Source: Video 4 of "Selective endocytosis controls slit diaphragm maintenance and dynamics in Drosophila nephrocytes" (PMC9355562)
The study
The authors use garland cell nephrocytes of Drosophila larvae, podocyte-like filtering cells, to study how the slit diaphragm (the protein complex of the filtration barrier) behaves when endocytosis is manipulated for a short time. Nephrin here means its fly orthologue, Sns.

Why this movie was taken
It belongs to the tests of Rab5, a small GTPase of early endosomes that regulates uptake and cargo sorting. Rab5 was silenced by RNAi for 24 h before filming. Green is nephrin-GFP, GFP inserted at the C-terminus of the endogenous gene, present in one copy; it reports nephrin. Single panel, live confocal imaging of a dissected nephrocyte ex vivo in agarose and Schneider's medium. The view is a tangential section through the cell surface, where slit diaphragm proteins normally appear as fingerprint-like lines. The printed clock runs from 00:00 to 00:58, read as hours:minutes (the paper gives about 1 h); frame interval not stated. Scale bar 5 µm. No control cell is shown in this file.

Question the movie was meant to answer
What happens, if anything, to the surface nephrin-GFP pattern over about an hour after acute Rab5 silencing?

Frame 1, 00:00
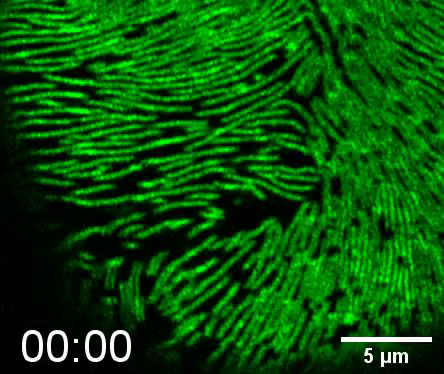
Garland nephrocytes filter hemolymph through narrow slits in their surface. Each slit opens into a membrane channel and is bridged by a diaphragm in which Sns, the fly nephrin, partners with the Neph1 orthologue Kirre. Known work puts slit width at tens of nanometres, so each nephrin-GFP line probably represents one whole slit, its two membrane edges unresolved. Endocytosis from the channels takes up filtered cargo and can also remove diaphragm protein, which must then be recycled or degraded. Rab5 acts at the early endosome in that traffic, so silencing it asks whether the diaphragm pattern depends on continuous turnover.

After 24 h of silencing, the cell still holds much of its nephrin in long, roughly parallel slits, but their order is uneven. Domains of different orientation meet at abrupt boundaries, many lines stop at free ends, and nephrin-poor patches separate them, the largest beside the junction of three domains. Elsewhere the lines merge into a nearly continuous nephrin sheet, either because slits crowd below resolution or because nephrin has spread outside them. The fading margin partly reflects the cell curving out of focus. Without a control, or an earlier time point, I can't assign these gaps to Rab5 loss; one frame also says nothing about whether the lines move.

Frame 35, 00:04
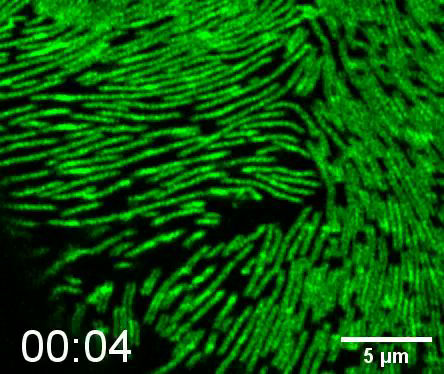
Over four minutes the nephrocyte keeps most of its slits: the same lines, domain boundaries and large nephrin-poor gap can still be recognised, so there is no wholesale loss of nephrin. Local remodelling shows at free ends. By 00:02, two short slits near the cell margin have been replaced by a compact nephrin patch, and a slit end beside the gap has broadened. The broad end resolves into two parallel lines again by 00:04, so lateral crowding of neighbouring slits explains it better than fusion, although a focal change could too; the marginal patch remains. Nothing here shows endocytosis.

From about 00:03 the surface quickly spreads: slits on opposite sides of the domain junction first move apart, then whole groups in the left-hand domain and margin are carried outward by up to 1 µm in about half a minute while the junction hardly moves. That speed and coordination suggest mechanical flattening or swelling rather than nephrin traffic. More of the margin comes into view, and parts of the nephrin sheet resolve into lines and small gaps, favouring crowded slits over diffuse nephrin there, although sharper focus may contribute. The newly visible gaps therefore need not be new, and Rab5's role remains untested without a control.

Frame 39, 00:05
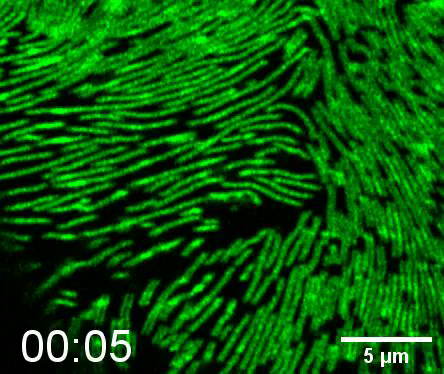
The nephrocyte's surface is still deforming, and the slits move with it as a connected sheet. Within about a minute, slits toward the fading margin shift by roughly half a micrometre or more, while those around the domain junction barely move. Unequal displacement rules out simple drift of the whole cell and fits continued stretching, flattening or tilting of the surface. The slits keep their order, free ends and most contacts, as expected if neighbouring diaphragms are held by shared membrane and cortex.

At the margin, a blurred nephrin arch now appears as two short parallel slits, and the adjacent compact patch looks more elongated. The earlier replacement of two slits by that patch may therefore have been crowding or a change of focal level rather than fusion. The large gap opens slightly without obvious nephrin loss from its borders, so spreading alone could widen it. None of this is visible endocytosis, nor can it be attributed to Rab5 loss.

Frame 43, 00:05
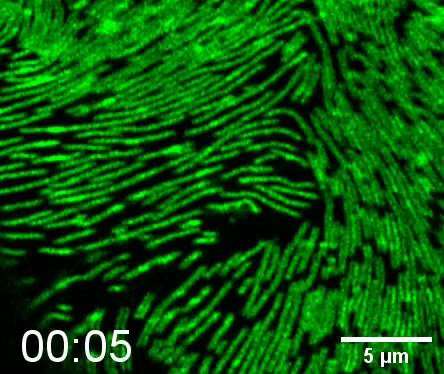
The nephrocyte's surface keeps spreading in one direction, still carrying its slits as a linked sheet. The left-hand domain and margin move about 0.8 to 1 µm, the borders of the large gap about 0.6 µm, and slits above the domain junction only about 0.2 to 0.3 µm. Even slits around the junction now move, so a shift or roll of the whole cell in the agarose has probably joined the earlier stretching or tilting, but a four-fold difference between domains means deformation is still large. Slit order, spacing and the large gap survive almost unchanged, showing that the surface can move this far without the diaphragms being dismantled. A fan of differently oriented slits entering at the far edge is newly exposed membrane, not newly built diaphragm.

One small change goes beyond transport: a thickening on a long slit near the gap becomes a hooked side spur, and a nephrin ring at the domain boundary opens into fragments. Membrane rearrangement could separate crowded slits this way, but a change of focal level could too. Neither shows internalised nephrin, so the movement says little about Rab5.

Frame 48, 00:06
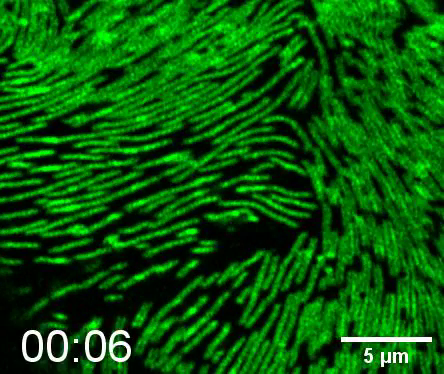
The nephrocyte's surface continues to move, again carrying its slits as a linked sheet, and the movement is now more even. Slits around the large gap, in the left-hand domain and in its uppermost part all advance about half a micrometre within about half a minute; only the slits just above the domain junction lag, at about 0.3 µm. Rolling or sliding of the whole cell therefore now contributes more, with stretching or tilting left mainly around that junction. In the upper crowded domain, more separate lines and small dark spaces appear within the nephrin sheet, strengthening the case for tightly packed slits there, although a change of focal level may help resolve them.

The two borders of the large gap travel together, so it barely widens. Locally, the hooked slit end at its edge straightens and thickens, and branched nephrin clusters on nearby slits become more compact. These could be slit ends rearranging or tilting through the focal plane. The slits otherwise keep their neighbours and length, with no visible nephrin loss to link to Rab5.

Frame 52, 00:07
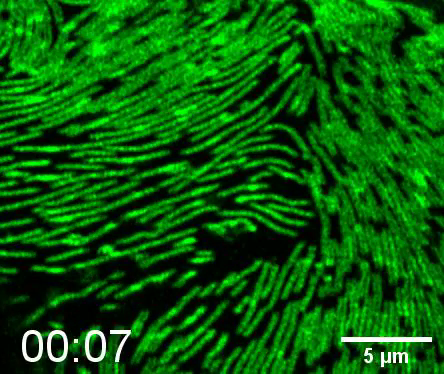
The nephrocyte's surface moves on at about 0.9 µm per minute, and its slits again travel as a linked sheet. Both borders of the large gap and the left-hand domain advance about half a micrometre, the uppermost slits keep pace at 0.5 to 0.6 µm, and the right-hand crowded domain moves slightly less, about 0.4 µm. Such even motion favours whole-cell rolling or sliding over continued stretching. The gap keeps its shape, so there is no sign of it growing by nephrin removal.

Small changes occur where slits already looked irregular. On the gap's upper border, a thin nephrin cluster broadens into an open, looped patch, and a short fragment near the hooked slit end now joins its neighbour through a blurred patch. Along the upper domain boundary, one long slit appears interrupted. Membrane bending could loop or break nephrin lines this way, but so could tilting through the focal plane. Most slits keep their length and neighbours, so the diaphragms remain stable here, and nothing yet separates an effect of Rab5 loss from mechanical movement.

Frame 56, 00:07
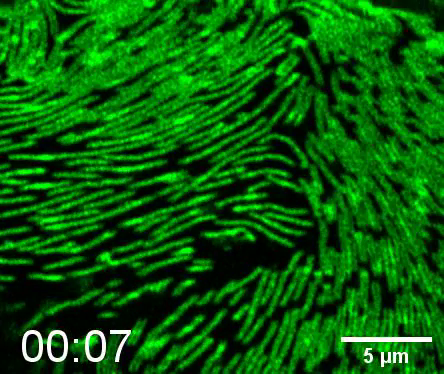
The nephrocyte's surface keeps moving at the same pace, and nearly all its slits advance together by about 0.4 to 0.6 µm. The uppermost slits move as far as the rest or slightly farther, so the movement stays nearly uniform and favours whole-cell rolling or sliding over further stretching. More curved slits come into view behind the leading domains, but these are probably existing membrane brought into view rather than new diaphragm. Both borders of the large gap move together, so it does not grow.

The irregular spots become simpler. The looped nephrin patch on the gap's upper border is now a thin line with a faint haze beneath it, and the blurred bridge near the hooked slit end has cleared, leaving separate slits. Because these shapes reversed within about a minute, the earlier looping and joining more likely reflected membrane tilting through the focal plane than lasting fusion, although brief membrane folding remains possible. The hooked end itself persists, so it may be a real bend. No nephrin loss can be tied to Rab5.

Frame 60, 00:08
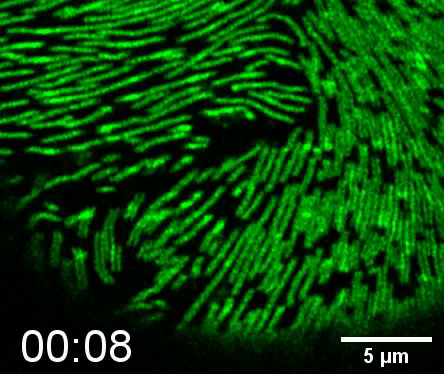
The nephrocyte's slits keep their arrangement over this minute; the jump of almost 7 µm is probably the field being re-centred, not the cell moving. Every domain shifts equally, opposite to the earlier steps, with no stretching or change in spacing. The large gap, its looped nephrin border with faint haze, and the three-domain junction survive almost intact. The main local change is a knob on a slit left of the gap, which now looks like a thickened, straighter end, within what a slight focus change could produce.

More of the cell's curving edge is now in view. There, short bent slits run nearly perpendicular to their neighbours, some slits end abruptly at small nephrin-poor gaps, and one patch remains an unresolved nephrin sheet. The disorder therefore extends beyond the large gap, but the gaps exposed here have no earlier record, so they cannot be counted as new losses or attributed to Rab5 silencing.

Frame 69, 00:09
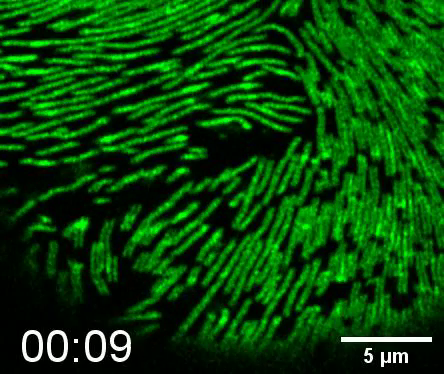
The nephrocyte's surface is moving toward the fading margin again, at about 0.5 µm per minute, roughly half its pace before the field was re-centred. Its slits still travel as a linked sheet: all domains shift about 0.6 µm. Slits on both sides of the large gap, at the domain junction and in the crowded domain keep nearly the same pace, so rolling or sliding of the whole cell remains the likeliest cause, now losing speed as the preparation settles. The gap and the smaller nephrin-poor holes keep their shape, giving no sign of nephrin removal from their edges.

Local changes lie in the sparse strip left of the gap. A short nephrin fragment opens into a hooked, partly doubled line, while the neighbouring slit loses a side bump and becomes smoother. Modest membrane bending is possible, but tilt through the focal plane could do the same. Neither shows internalised nephrin, so Rab5's contribution remains open.

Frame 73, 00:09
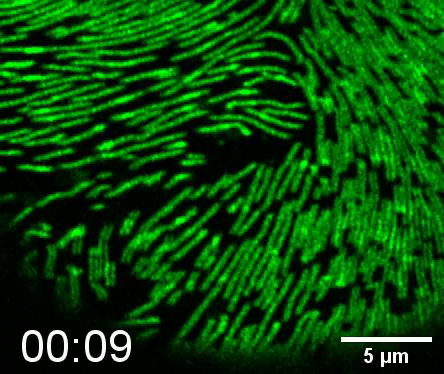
The nephrocyte's surface advances another 0.3 to 0.4 µm toward the fading margin in about half a minute, close to its previous pace, with its slits again carried as a linked sheet. The left-hand domain also shifts slightly sideways while the opposite domain hardly does, so a little stretching or tilting probably accompanies the rolling or sliding. Both borders of the large gap travel together and the smaller holes survive.

In the most crowded domain, more of the nephrin sheet now resolves into lines and dark spaces, again favouring packed slits over diffuse nephrin, though better focus could help. Near the margin, the compact triangular patch opens into a bent line, which suits crowded slits tilting into a different plane better than lasting fusion. A side bump on a left-hand slit flattens too. The hooked, partly doubled fragment persists. The faint nephrin spot within the gap simply moves with the surface, and nothing shows whether it is internalised. No slit loss is evident to link to Rab5.

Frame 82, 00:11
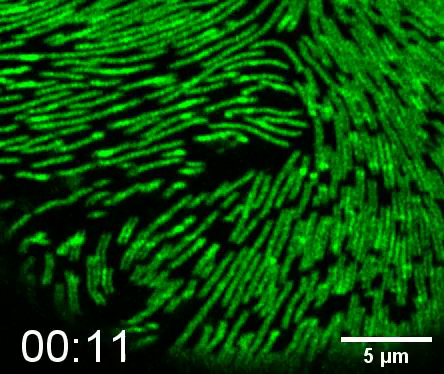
The nephrocyte's surface keeps creeping toward the fading margin, still carrying its slits as a linked sheet. All domains, including the slits nearest the margin, move 0.40 to 0.46 µm in just over a minute, so rolling or sliding of the whole cell explains this interval without further compression. The large gap keeps its outline.

On the gap's upper border, faint nephrin haze spreads beneath the hooked slit, then resolves into a loose loop reaching the faint spot. A similar loop appeared at 00:07 and vanished within a minute, so its return suggests a lasting sloped or folded patch of membrane that tilts in and out of focus. The spot may belong to that patch rather than to a free vesicle, though endocytic membrane just below the surface isn't excluded.

Below the gap, a short knobbed slit lengthens into an oblique line that touches its neighbour, forming a branch. That could be a new membrane contact or only apparent overlap; whether it persists will help decide. Neither change can be linked to Rab5 loss.

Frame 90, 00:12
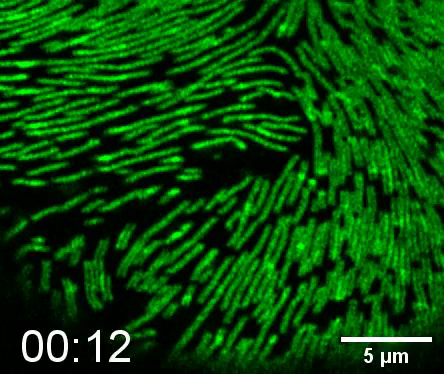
The nephrocyte's surface keeps slowing as it moves toward the fading margin, now at about 0.3 µm per minute, and its slits still travel as a linked sheet. Upper slits move nearly 0.4 µm in all and the lower and marginal ones about 0.3 µm, so slight compression or tilting may accompany the rolling. The large gap does not grow.

The nephrin loop and haze beneath the hooked slit disappear, leaving a clean hook and the faint spot. Elsewhere, a thick slit end and a side bump in the left-hand domain slim down, a diffuse haze below them weakens, and marginal patches open into finer lines. Such simplification at separate sites during one movement suggests membrane tilting through the focal plane rather than local nephrin removal. The spot outlasts the loop, which weakens the case that they form one patch; it may be a vesicle or a membrane fragment.

The branch below the gap persists, with a bright nephrin node where it meets its neighbour; membrane contact is plausible, though overlap remains possible. Nothing here isolates an effect of Rab5 loss.

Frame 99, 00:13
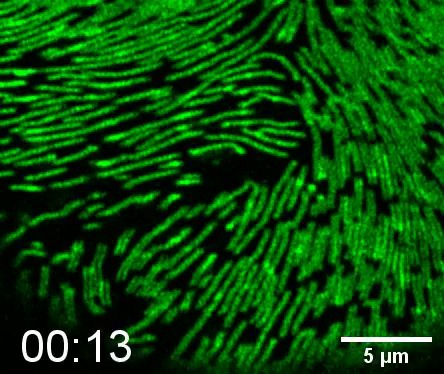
The nephrocyte's surface keeps creeping toward the fading margin, and its slits travel as a linked sheet at slightly different paces. Uppermost left-hand slits move about 0.4 µm, while those bordering the large gap and at the lower margin move 0.25 to 0.3 µm, so the surface is probably tilting or being slightly compressed as it rolls. Slits keep their order and most of their length, and the large gap does not grow.

Below the gap, the branch gives way by 00:13 to a short knob separate from its neighbour, so that contact was brief or only overlap. Just above it, the slit on the gap's lower border bends toward its neighbour and meets it in an arch. Slit ends could be touching there, or sloping membrane could make them seem to.

Beneath the hooked slit, faint nephrin haze returns around the spot. Its repeated return as the surface moves revives the idea of a sloped membrane patch at the focal limit, which I had thought weakened; a vesicle remains possible. In the left-hand domain a small knob emerges on a slit. None of this shows nephrin removal, so Rab5's effect stays unresolved.

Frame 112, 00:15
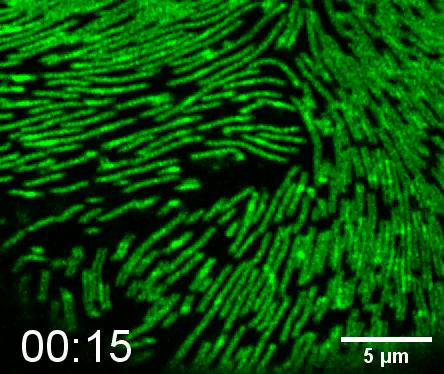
The nephrocyte's surface keeps slowing, now to about 0.15 µm per minute, still carrying its slits as a linked sheet toward the fading margin. Uppermost slits advance about 0.35 µm, both borders of the large gap about 0.3 µm, and the lowest slits about 0.25 µm, so only slight tilting or compression accompanies the movement. The gap keeps its outline, with no sign of nephrin loss from its edges.

On the gap's lower border, the arch between two neighbouring slits persists, and nephrin beneath it concentrates for over a minute into a bright bar along one slit. Crowding of touching slits could do this, but so could two slits overlapping as the surface tilts.

In the left-hand domain, a thick slit end slims, then gains a short spur pointing toward the neighbouring slit's free end. This could be early membrane contact, or a sloped end entering focus; whether it persists will help decide. Left of the gap, a short doubled nephrin patch becomes one compact bar, probably by tilting. Haze beneath the hooked slit briefly forms a loop, then fades back around the spot, again favouring sloped membrane at the focal limit over a free vesicle. Rab5's role remains untested here.

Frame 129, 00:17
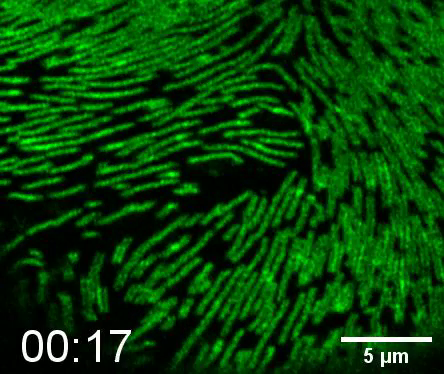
The nephrocyte's surface has almost stopped by the end of this interval, its slits still linked as a sheet. Every domain, from the uppermost slits through both borders of the large gap to the lowest ones, moves a further 0.2 to 0.3 µm toward the fading margin, so there is little left of the earlier tilting or compression. The gap keeps its outline.

On the gap's lower border, the bright nephrin bar fades and the arch above it loosens, so that crowding or contact was reversible. The spur on the left-hand slit shortens to a blunt end without joining the neighbouring slit. That weakens the idea of early contact and favours a sloped slit end passing through focus. The compact bar left of the gap becomes irregular and partly doubled again, so its condensation was also reversible. The hooked slit relaxes toward a smooth arc, with only faint haze beneath it; the hook I thought might be a lasting bend now looks at least partly tilt-dependent.

Nephrin signal dims in all domains at 00:17, more consistent with a focal shift or bleaching than with local removal. No slit loss is evident to link to Rab5.

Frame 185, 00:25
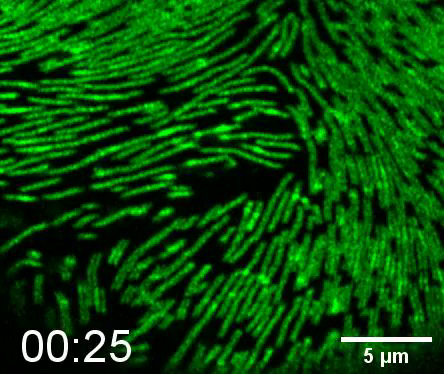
The nephrocyte's surface settles: over eight minutes its slits shift only about 0.3 µm, so local changes are easier to separate from transport. The large gap does not grow, and slits keep most of their neighbours. Nephrin signal recovers from the last dimming, which therefore reflected focus more than bleaching.

The crowded domain beyond the three-domain junction resolves further from a sheet into fine parallel lines. On its boundary, a broad nephrin patch has condensed by 00:21 into a compact knob, while the long boundary slit's lower end separates from its neighbours as a rounded tip. Both persist to 00:25, so real membrane rearrangement is more plausible here than at earlier flickering sites, though a lasting focal change could still contribute.

Farther up, a dense wedge opens into a hairpin of two slits joined at one end. Above the gap, neighbouring slits become bridged around a small hole, and in the left-hand domain two slit ends appear to join. These may be membrane contacts or overlap. None shows internalised nephrin or can be assigned to Rab5 loss.

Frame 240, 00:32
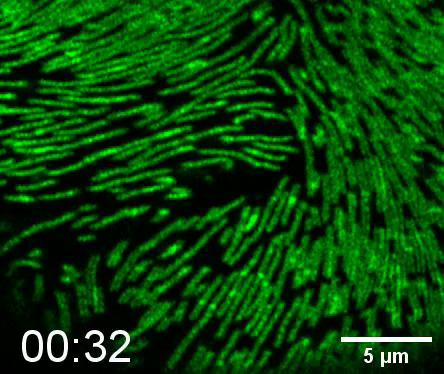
The nephrocyte's surface is nearly stationary: over seven minutes most slits shift only about 0.1 to 0.2 µm, and they keep their length and neighbours. The large gap keeps its outline, so there is still no sign of nephrin retreating from its borders.

Above that gap, the bridge between neighbouring slits comes apart: by about 00:28 the lower slit has a free end, and it still does at 00:32. The earlier contact was therefore not lasting fusion. Below the gap, the ends of two neighbouring slits brighten into compact nephrin thickenings by about 00:31. Nephrin may be gathering at these ends, or they may be tilting upright in the focal plane. The knob on the crowded domain's boundary dims from about 00:30 and becomes irregular, so it is less stable than I suggested; the rounded tip of the boundary slit beside it remains.

Within the crowded domain, small slot-like nephrin-poor spaces open between slits late in the interval, but nephrin-poor area there stays at about 12%, so this looks like local parting of packed slits or a slight focal change rather than net nephrin removal.

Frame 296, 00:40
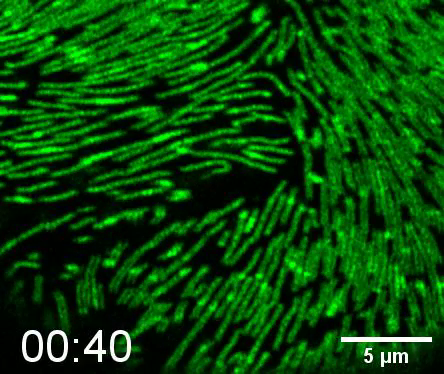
The nephrocyte's surface stays nearly still, with slits shifting less than 0.2 µm, while a few slit ends reshape slowly. The hooked slit on the large gap's upper border curls progressively, and by 00:40 it is a hairpin whose faint return limb reaches where the nephrin spot lay. That favours the spot being part of the folded slit rather than a free vesicle, although overlap of the two can't be excluded. Just above it, a neighbouring slit end draws close by about 00:35 and then meets the border slit at a bright junction; membrane contact is plausible, but an earlier bridge nearby came apart. Below the gap, the bright thickenings on two slit ends persist, so they are steadier than the earlier flickering sites.

At the crowded domain's boundary, the long slit's rounded tip gives way to a short oblique crosspiece, first clear around 00:37, and the adjacent knob looks compact again. Its dimming near 00:31 was therefore reversible. Packed slits in both dense domains resolve more sharply, probably through focus. The gap does not grow, and no nephrin loss can be tied to Rab5 silencing.

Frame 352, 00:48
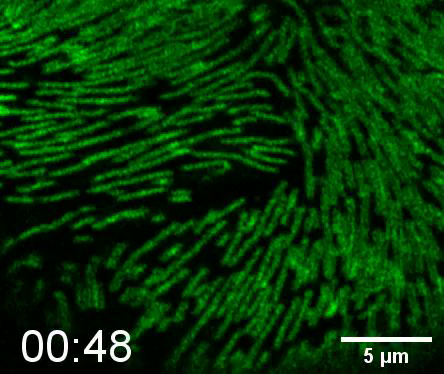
The nephrocyte's surface is at rest, and its slits keep their order, domain boundaries and most of their length. The large gap keeps its outline, with no nephrin retreating from its borders.

Nephrin signal declines slightly from about 00:43, then dips in every domain at 00:46 and again at 00:48, recovering in between within about half a minute. Crowded slits blur back toward a sheet during the second dip. So brief a loss fits a focal or imaging change, not nephrin removal.

One change is more local. A short isolated slit below the gap shrinks from about 00:41 and has lost roughly a third of its visible area by 00:48, while similarly small slits nearby keep theirs. Nephrin may be leaving this slit, or it may be sinking out of focus on its own patch of membrane.

Left of the gap, the compact nephrin bar opens gradually from about 00:44 into two short parallel lines, so it was probably paired or folded slits rather than a fused aggregate. At the crowded domain's boundary, the oblique crosspiece fades, leaving a straight slit, so it was not a lasting bridge. The hairpin and the junction above it persist. Rab5's contribution remains unresolved.

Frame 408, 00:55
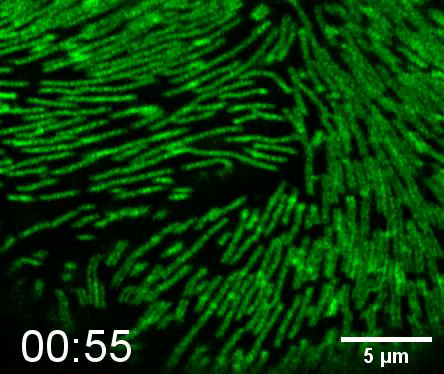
The nephrocyte's surface is nearly at rest, and its slits keep their order, free ends and neighbours. The large gap keeps its outline. Nephrin signal recovers in every domain within about half a minute and largely holds to 00:55, too quickly and uniformly for new slit assembly. The dimming at 00:48 was therefore mainly a focal or imaging change, not nephrin removal; the slightly lower level afterwards fits slow bleaching. As the signal returns, the crowded domains resolve again into packed parallel slits, and blurred marginal patches become short lines and a thin arc, so the nephrin there was still in slits. The short isolated slit below the gap does not recover with them and keeps shrinking, so its loss of signal is local.

The former compact bar left of the gap remains two short lines, supporting paired or folded slits. On the gap's upper border, the hairpin's return limb fades to haze, leaving a hook, so its curling was partly reversible or tilt-dependent. One slit end beside the domain junction now appears to reach the boundary slit; contact or overlap could explain that. Nothing shows nephrin internalisation or isolates an effect of Rab5 loss.

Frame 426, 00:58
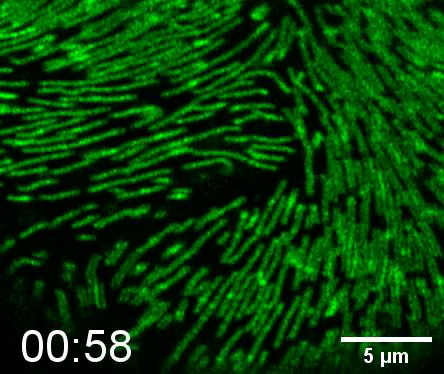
The nephrocyte's slits end the hour nearly at rest, keeping their domains and neighbours, and the large gap keeps its outline. Beside the domain junction, the slit end that seemed to reach the boundary slit is separate again by 00:56 and stays so. That apparent junction was therefore brief contact or overlap, not lasting fusion. Left of the gap, the two short lines draw back into a more compact bar, so their separation was also reversible. In contrast, the contact above the gap that formed around 00:35 still holds, and the short isolated slit below the gap is now less than half its earlier size.

Over the whole movie, nephrin stays mostly in recognisable slits; their ends bend, meet and part, but the large gap's area changes by only about 6% after 00:09. The surface pattern is thus largely stable on this timescale. The disorder was already present at the start and could have developed during the preceding 24 h of Rab5 silencing, but without a control that remains a guess. Stable lines also don't exclude nephrin exchange within them, which would need photobleaching or uptake assays.

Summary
Garland nephrocytes filter hemolymph through narrow slits bridged by a diaphragm containing Sns (fly nephrin); each slit opens into a membrane channel where endocytosis takes place. Rab5 normally directs internalised cargo at the early endosome. After 24 h of Rab5 silencing, the nephrin-GFP pattern was already uneven at 00:00: mostly long slits, with domains meeting abruptly, free ends, crowded areas and a large gap.

From about 00:03 the surface spread unequally, then moved more evenly, carrying slits as a linked sheet at about 0.9 µm per minute. The jump at 00:08 was probably re-centring of the field. Movement then slowed smoothly, to about 0.5 µm per minute near 00:09 and almost nothing by 00:18. As the surface spread and focus changed, sheet-like nephrin resolved into packed slits, so much of it was crowded rather than diffuse. Slit ends bent, met and separated, mostly reversibly, while domains and the large gap persisted. Two changes lasted to the end: a contact above the gap formed around 00:35, and a short slit below it shrank. Signal dips near 00:17 and 00:48 recovered within an image or so, indicating mainly focal or imaging change, on top of a slow decline that fits bleaching.

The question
Partly answered. Within this hour the surface nephrin pattern is largely maintained: the same slits, domains and large gap can be followed from 00:09 to 00:58, and the gap's area changes by only about 6%. The paper's movie of a nephrocyte without silencing (Video 1) changes about as much: similarity between images falls by about 0.07 over 20 minutes in both. That cell also shows domains, free ends, crowded patches and gaps at junctions, so these features alone do not mark Rab5 loss. Its nephrin-poor area is smaller, 12 to 16% against about a third here, but this is one cell each, seen at different parts of the surface. Other work reports lower slit diaphragm density at the surface and internal aggregates after Rab5 silencing (PMC8710305), so the sparse areas may have formed before filming.

The movie shows neither that earlier loss nor endocytosis, nor whether nephrin turns over within stable lines.

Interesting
1. The largest gap lies where three slit domains meet (00:00 to 00:58). Mismatched orientations may hinder slit packing there, and gaps at such junctions also occur without silencing. The location is clear, the cause a guess. Mapping gap size against slit orientation in control and Rab5-silenced cells would test it.

2. Slits move as a linked sheet, yet domains shifted up to four-fold or more unequally from 00:04 to 00:05. Shared membrane and cortex may couple them while allowing deformation. I'm confident about the coordinated movement, less so about true strain. Volumetric imaging with a membrane marker, then acute actin disruption, could separate rolling from stretching.

3. A short isolated slit below the gap shrinks gradually from about 00:41, from roughly 0.5 to 0.2 µm² by 00:58, while other equally short slits nearby stay constant. Shortness alone therefore does not make a slit unstable; this one may be losing nephrin, or sinking out of focus locally. The shrinkage is clear, the cause is not. Tracking many slits in z-stacks, with controls and a surface-nephrin antibody pulse, would distinguish these.

